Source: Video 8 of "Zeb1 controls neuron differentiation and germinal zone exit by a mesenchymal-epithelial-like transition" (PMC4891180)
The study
The authors purify granule neurons and their progenitors from the cerebella of 7-day-old mice, introduce plasmids by nucleofection, and test how changing the level of Zeb1, or of genes it may regulate, affects differentiation, cell shape, migration and adhesion.

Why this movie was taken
It is the control for a set of movies of cell adhesion; the others show cells overexpressing Zeb1, alone or with one added gene. Here there is no added Zeb1. Dissociated cells in a culture dish carry JAM-C-pHluorin (green), a tagged adhesion receptor used to show adhesions, and H2B-mCherry (red), which marks nuclei. The preparation is usually about 95% granule neurons and 5% glia; glia are not separately labelled. Single panel, spinning disk confocal. The printed clock (hours:minutes:seconds) runs from 02:18:18 to 03:48:15 over 46 frames, about 2 min apart; what its zero refers to is not stated. Scale bar 10 µm.

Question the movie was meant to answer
Where is the JAM-C adhesion signal in control cells, and how do it and the cells change over time?

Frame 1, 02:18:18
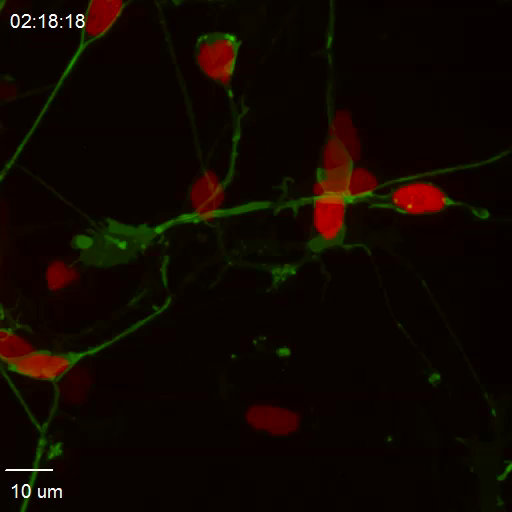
These are early postnatal mouse cerebellar granule neurons, and the movie asks where unmanipulated cells place their adhesions. In the cerebellum, progenitors proliferate in the external germinal layer, then exit the cycle, extend axons and migrate inward. JAM-C is a transmembrane receptor that binds JAMs on neighbouring cells; other work shows it is recruited through the polarity protein Pard3 and supports the adhesion needed to leave the germinal zone. Because pHluorin is quenched at acidic pH, the tag mainly reports JAM-C at the cell surface. Zeb1 is thought to hold cells in an immature state, partly by repressing polarity genes, so this control sets the baseline.

Most labelled cells already look neuronal, with compact nuclei, thin cytoplasm and long, slender processes, some carrying short side branches. JAM-C outlines somata and neurites but is uneven: it is strong along the shared neurite tract and where clustered somata meet it, and in puncta capping one soma opposite its neurite. The brightest contacts are probably adhesions, although overlapping membranes would also add signal. Dim or JAM-C-negative nuclei probably reflect uneven plasmid uptake. The broad, flat JAM-C-positive expansion at the tract's end could be a large growth cone or a glial lamella. One frame cannot show which contacts are stable.

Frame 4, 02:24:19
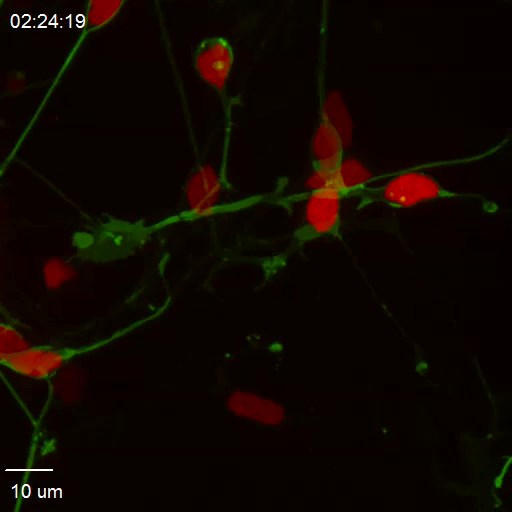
Neurons are pulling on their contacts, and one fine link gives way while the main adhesions hold. A faint neurite runs from a dim JAM-C-positive sheet under the cluster to another sheet well away from it. It is continuous until 02:20 but has a gap by 02:22. Its far remnant shortens by about 9 µm in the next two minutes and the near sheet keeps a tapering tail, as if the neurite broke or let go under tension.

In the soma cluster, the upper neuron's nucleus moves about 2 µm away from the shared tract, toward its long process. Its trailing cytoplasm narrows into a neck, while JAM-C stays bright where that neck meets the tract. This looks like nuclear translocation against an adhesive anchor, probably driven by actomyosin and microtubule motors, although neither is labelled.

The bent neurite below the cluster straightens as its end swelling is drawn about 2 µm closer, so a lateral attachment has probably released. The capped neuron's neurite also straightens and now ends in a small foot beside the tract; its soma shifts toward that neurite and keeps its JAM-C cap. The main adhesions therefore persist as finer contacts remodel within minutes.

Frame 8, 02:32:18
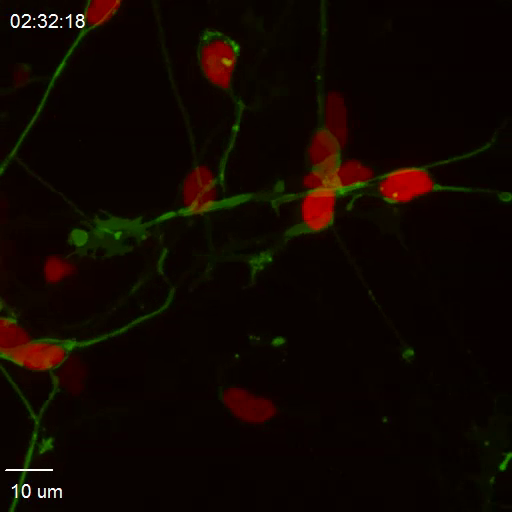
The neurons are remodelling their finer processes while their somata stay held at the main contacts, so movement here is not persistent. The upper neuron's nucleus creeps back toward the tract by between 1 and 2 µm, a little at a time. Its earlier advance therefore now looks like part of a back-and-forth movement rather than sustained migration, perhaps because its JAM-C-rich neck still anchors it elastically.

The thin neurite below the cluster steadily shortens by about 2–3 µm as its end swelling approaches the soma, fitting weak distal attachment under tension. Meanwhile, the neuron just beyond the cluster straightens and lengthens its outward process by 4–5 µm, as its end swelling moves out and its soma edges the other way.

The capped neuron keeps its punctate JAM-C cap, but its neurite shaft bends over to its side foot, which hardly moves, suggesting that this foot gripped while the shaft was pulled onto it. The flat expansion at the tract's end opens holes along its free margin and becomes spikier, so parts of its sheet are probably withdrawing between its filopodia.

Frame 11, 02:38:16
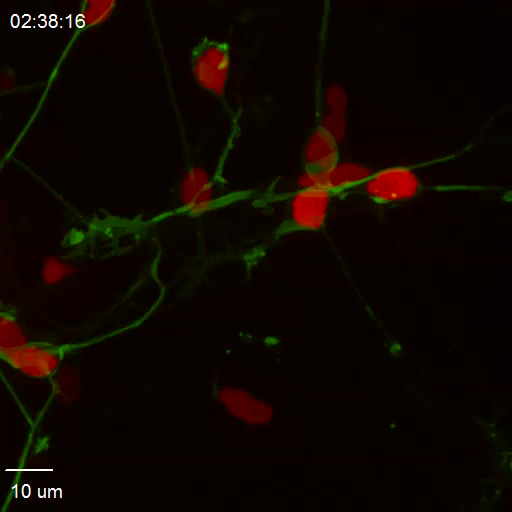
The cluster keeps its JAM-C-rich junction on the tract while force deforms the cells around it. The neuron beyond the cluster shifts its soma about 2 µm toward the junction, but its distal swelling barely moves. Its outward process is therefore drawn longer, straighter and thinner near the soma, suggesting a gripping tip and a stronger proximal pull, not growth alone.

Beside the upper neuron, a dim JAM-C-negative cell's nucleus lengthens away from the tract and pinches into an hourglass. This is probably squeezing during nuclear movement; nothing resembles condensed mitotic chromosomes. The upper neuron's own nucleus stays put while the cytoplasm behind it rounds out.

The capped neuron moves toward its neurite and keeps its cap; the shaft shortens by roughly 2–3 µm and roughens with short spikes, while its foot spreads slightly. The tract's side branches swap shape, one knob sharpening as its neighbour collapses, and the thin neurite below the cluster slows its shortening.

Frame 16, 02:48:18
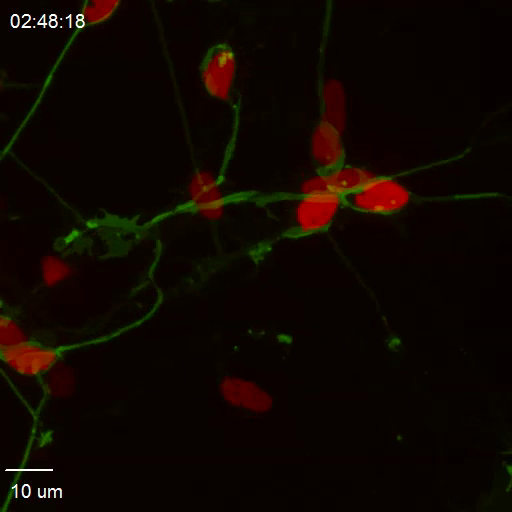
The neuron beyond the cluster is migrating soma-first into its neighbours, the most sustained movement so far. Its nucleus advances about 2.5 µm and dips beneath the tract, while the lower neuron swings about 1.5 µm to meet it, so their nuclei come about 4 µm closer. The moving nucleus also slides past a JAM-C punctum that stays in place and ends up nearer its rear. In other migrating granule neurons JAM-C adhesions are likewise passed by the soma (PMC4289176), so this is probably a grip point. JAM-C forms a curved band around the advancing edge and underside, possibly a new contact, though membrane seen edge-on could look similar. The trailing process thins near the soma as a brighter thickening lies farther out.

The upper neuron's trailing cytoplasm condenses into a JAM-C-rich cup and neck; the nucleus again edges away from the tract without breaking that link. The neighbouring hourglass nucleus loses its waist and stays in one piece, supporting transient squeezing rather than division.

The capped neuron keeps its cap and foot, while its shaft resorbs its spikes and smooths. The flat expansion breaks up further, then refills as a sheet, so its thinning was not lasting withdrawal.

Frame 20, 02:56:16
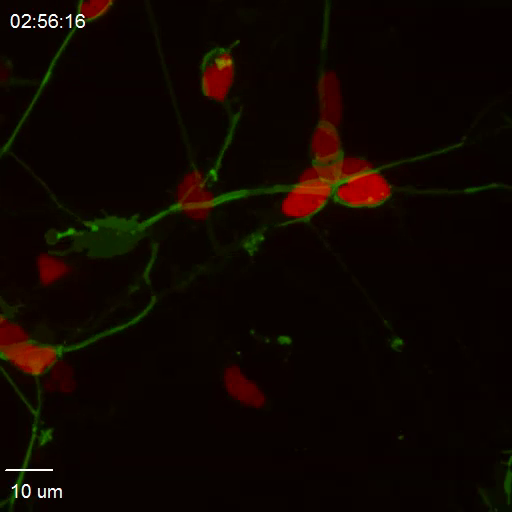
The neuron beyond the cluster completes a forward step. JAM-C-outlined cytoplasm already lay ahead of its nucleus, and the nucleus now moves about 4 µm along the tract and fills that space. A continuous JAM-C rim persists around it. The JAM-C punctum it was passing stays put until 02:54 and is by then at the nucleus's rear edge. This order resembles the two-stroke cycle described in migrating granule neurons, in which cytoplasm swells ahead before the nucleus follows, with the soma moving over adhesions set down earlier.

The lower neuron tilts and shifts about 2 µm the same way, as does a dimmer nucleus further along the tract, so shared traction or pushing probably contributes. The lower neuron's thin process stretches by about 4 µm while its end swelling stays put, so that distal attachment is stronger than I suggested earlier.

The tract bows about 2 µm closer to the upper neuron's nucleus, whose trailing JAM-C cup becomes a band above a tapered neck. Its dim neighbour keeps its distance from the tract. The capped neuron's foot gathers into a knot, and a fine protrusion emerges from its cap. The flat expansion fills out, favouring renewed spreading.

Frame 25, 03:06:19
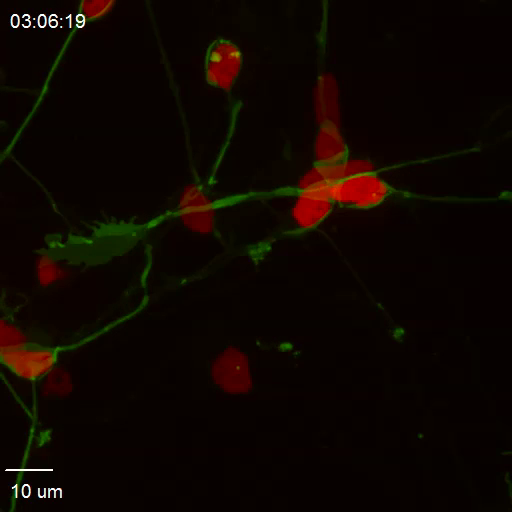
The migrating neuron beyond the cluster mostly pauses, then packs more tightly against the lower neuron. Only in the last four minutes or so does its rear advance, by nearly 2 µm, drawing the trailing pole into a JAM-C-lined cone. The lower neuron then pivots toward it and their nuclei overlap. JAM-C stays around both outer edges, and a thin JAM-C line remains between the two cells, so their contact narrows under the overlap without disappearing. The upper neuron keeps its JAM-C band.

The capped neuron reverses: its soma moves 2–3 µm away from the tract, its neurite straightens under probable tension, and its foot still holds. The cap protrusion withdraws within minutes, while its JAM-C resolves into two patches, possibly endosomal or folded membrane.

The lower neuron's thin process shortens by about 4 µm as its swelling yields, so that attachment resists only intermittently. The flat expansion spreads steadily by 2–3 µm along its leading protrusion, as a growth cone or lamella would, and reaches over the edge of a compact, triangular nucleus that has no JAM-C of its own.

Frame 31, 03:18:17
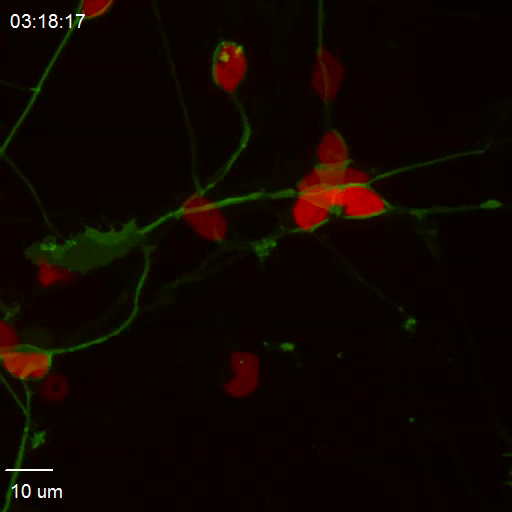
The upper neuron's dim neighbour breaks out of the soma cluster. The front of its nucleus moves about 8 µm away from the tract by 03:14, slips back by about 2 µm and rounds out as a gap opens behind it. Its earlier hourglass shape was therefore probably squeezing before migration. It has little detectable JAM-C of its own, so the JAM-C-positive process probably serves as a track. While the two still touch, the upper neuron's nucleus is drawn out by about 2 µm after it. It then recoils about 3 µm as the gap opens, which suggests they were mechanically linked; its JAM-C band persists.

As the migrating neuron's nucleus tilts and becomes notched, the JAM-C line between it and the lower neuron thickens into a bright spot, so that contact is kept. Its distal swelling retracts about 3 µm toward the soma. Beside its trailing process a faint JAM-C sheet draws into a pointed cone, probably another cell's growth cone.

The capped neuron keeps its cap, but its neurite buckles into an elbow, then smooths into a curve while its foot settles onto the tract, so tension has probably relaxed. The flat expansion extends distally over part of the triangular nucleus.

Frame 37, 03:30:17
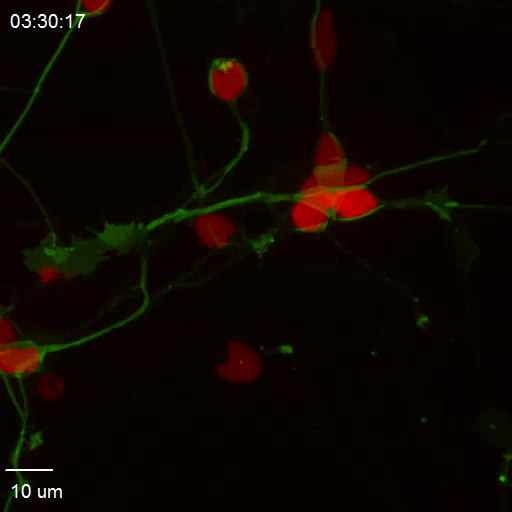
The upper neuron's escaped neighbour keeps migrating in bursts, now well outside the cluster. Its nucleus pauses briefly, travels about 7 µm further in roughly six minutes, then stalls again, lengthening along the process as it goes. This stop-and-go pattern suggests pulses of actomyosin pulling on the nucleus. The JAM-C-positive strand behind it stays straight and is probably a guiding process, though a trailing neurite is possible.

The dim nucleus farther along the tract also slides 2–3 µm away from it and rounds up, while the cluster's JAM-C rims and central spot persist, so migration continues around a stable adhesive core.

The faint growth cone runs out along the migrating neuron's trailing process, then peels off it onto open substrate. Late on, the migrating neuron's bright distal swelling comes back about 8 µm in as many minutes and meets a second swelling moving outward; a spiky expansion forms there. The thin strand left beyond could be a retraction fibre or another neurite.

The capped neuron moves about 2 µm toward its neurite, mostly late, with its JAM-C patches gathered at the rear pole. The tract's flat expansion narrows in the middle and becomes jagged.

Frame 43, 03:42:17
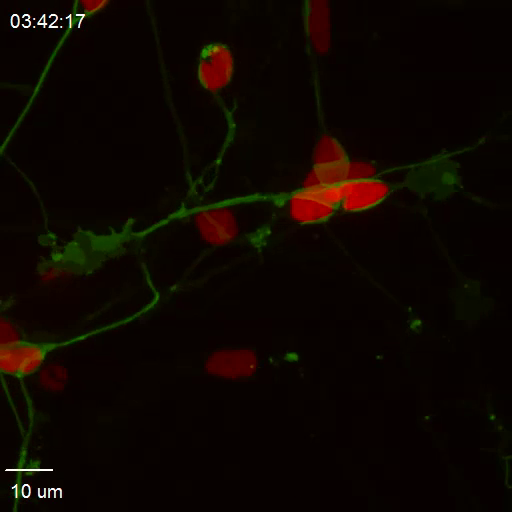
The faint growth cone now crosses open substrate, advancing about 11 µm in 12 minutes and leaving a thin shaft back toward the migrating neuron's rear pole. This is the clearest neurite outgrowth so far; its dim JAM-C and route suggest a separate, weakly labelled cell.

The migrating neuron itself reverses. Its nucleus slides about 2 µm away from the lower neuron and lengthens along the tract. JAM-C stays at the notch between them and around their outer edges, so the contact probably stretches or slides without breaking. In the last four minutes or so, the spiky expansion on its trailing side spreads into a broad, thin sheet, perhaps its own exploring growth cone.

The escaped neighbour takes another 3 µm step mid-interval, then stalls, supporting pulsed nuclear pulling. The capped neuron backs about 2 µm from the tract; its JAM-C patches spread into a wider punctate cap and its foot frays into looping strands, as if gripping at several points under tension.

The tract's flat expansion withdraws about 3 µm. The triangular nucleus at its edge, already shrinking in outline, loses about half its H2B brightness while other nuclei do not, so it is dying or leaving focus. The isolated JAM-C-negative nucleus loses its notch and elongates.

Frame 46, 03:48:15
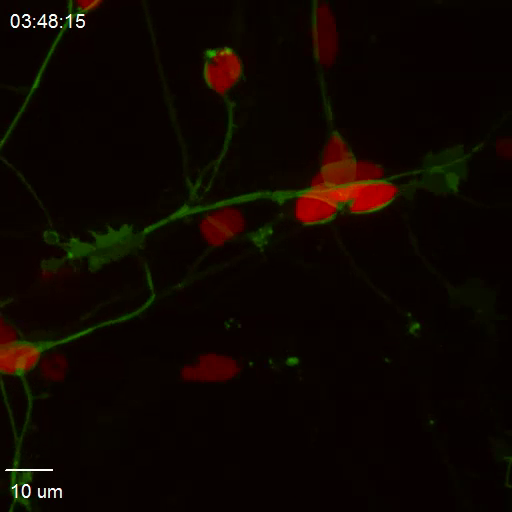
Over the last six minutes, the neurons keep moving around JAM-C contacts that hold. The isolated JAM-C-negative cell moves most: its nucleus travels about 4–5 µm and ends with a narrow nose leading, so it was probably squeezing forward rather than merely changing shape.

The escaped neighbour slips about 2 µm back toward the cluster, mostly in the last two minutes, so its earlier bursts were reversible. The upper neuron's nucleus tapers into the base of its process, as if pulled, but its JAM-C band remains. The migrating neuron edges slightly farther from its neighbour with JAM-C still at the notch, supporting a flexible contact. The faint growth cone pauses and spreads, keeping its new shaft.

The capped neuron loses its fork and gathers its foot loops into finer strands, while its JAM-C patches collect at the rear pole. The tract's flat expansion keeps withdrawing into a jagged sheet, and the triangular nucleus beside it fades almost away.

Overall, control JAM-C stays enriched along shared neurites and soma contacts; durable adhesion coexists with back-and-forth movement. The rear cap could be a separate, non-junctional pool, or adhesions gathered behind the soma, as reported in migrating granule neurons (PMC4289176).

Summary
Granule neurons move by gripping neighbours and neurites while pulling on soma and nucleus. Here the soma cluster stays attached to its JAM-C-rich tract for 90 minutes while individual cells rearrange. By 02:56:16 the neuron beyond the cluster closes about 7 µm on the lower neuron, its nucleus filling cytoplasm already ahead of it and passing a stationary JAM-C punctum. It then stays in contact, though it edges back after 03:30:17. The upper neuron's dim neighbour has an hourglass nucleus at 02:38:16, breaks out after 03:06:19 and ends about 16 µm beyond its position then, after stop-and-go steps and a slight reversal. The upper neuron's nucleus is stretched after it, then recoils as they part. The capped neuron moves back and forth while its neurite buckles and straightens, yet its JAM-C cap persists. Fine neurites are less stable: one breaks by 02:22, and a faint growth cone forms by 03:18:17 and grows about 11 µm between 03:30:17 and 03:42:17. Flat expansions repeatedly spread and withdraw. Actomyosin probably supplies the force, but no motor is labelled.

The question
The movie answers this partly. In control cells JAM-C outlines somata and neurites. It is strongest along the shared tract, where cluster somata meet the tract and each other, and in the capped neuron's rear puncta. From 02:56:16 to 03:48:15 it borders the migrating neuron and marks the line or notch with its neighbour, even when their nuclei overlap. The upper neuron's sharp band at 02:56:16 looks broader and less distinct by 03:48:15. Large contacts thus persist while finer ones remodel. Overlapping membrane mimics enrichment, unlabelled partners hide contacts, and JAM-C alone does not prove adhesion. The companion Zeb1 movie shows more scattered somata and shorter, branched processes, but it covers earlier clock times (00:12–01:42) and still has some bright contacts and caps, so one pair of movies cannot size the effect.

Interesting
1. The migrating neuron's nucleus overtakes a JAM-C punctum that scarcely moves from 02:38 to 02:54, ending with it at the rear. The capped neuron holds JAM-C opposite its neurite with no labelled partner there. In other granule neurons, adhesions formed ahead of the soma coalesce behind it (PMC4289176), so the cap could be such a remnant; recycling membrane or an unlabelled partner are alternatives. I am confident of the overtaking, not of the cap's identity. Acid and ammonium chloride washes would separate surface from internal receptor, and a membrane dye would reveal partners.

2. The dim neighbour's nucleus deforms before escaping along a JAM-C-positive process, and the upper neuron's nucleus recoils as it leaves. Nuclear squeezing and adhesion to the upper neuron may both limit exit. I am fairly sure of the sequence, less of its cause. Test it with myosin II inhibition, JAM-C knockdown in the track cell only, and a cytoplasmic label.

3. Two nuclei may be in trouble. A compact, triangular one shrinks in outline after the flat expansion reaches it (about 03:06) and loses over half its H2B brightness from 03:34 to 03:48:15, while other nuclei do not. A dim one beside the lower-left neurons goes from lobed at 02:56:16 to ring-shaped by about 03:12, then stays so without fragmenting, which argues against rapid apoptosis. The first could be death or loss of focus; z-stacks and a live caspase-3 reporter would decide.

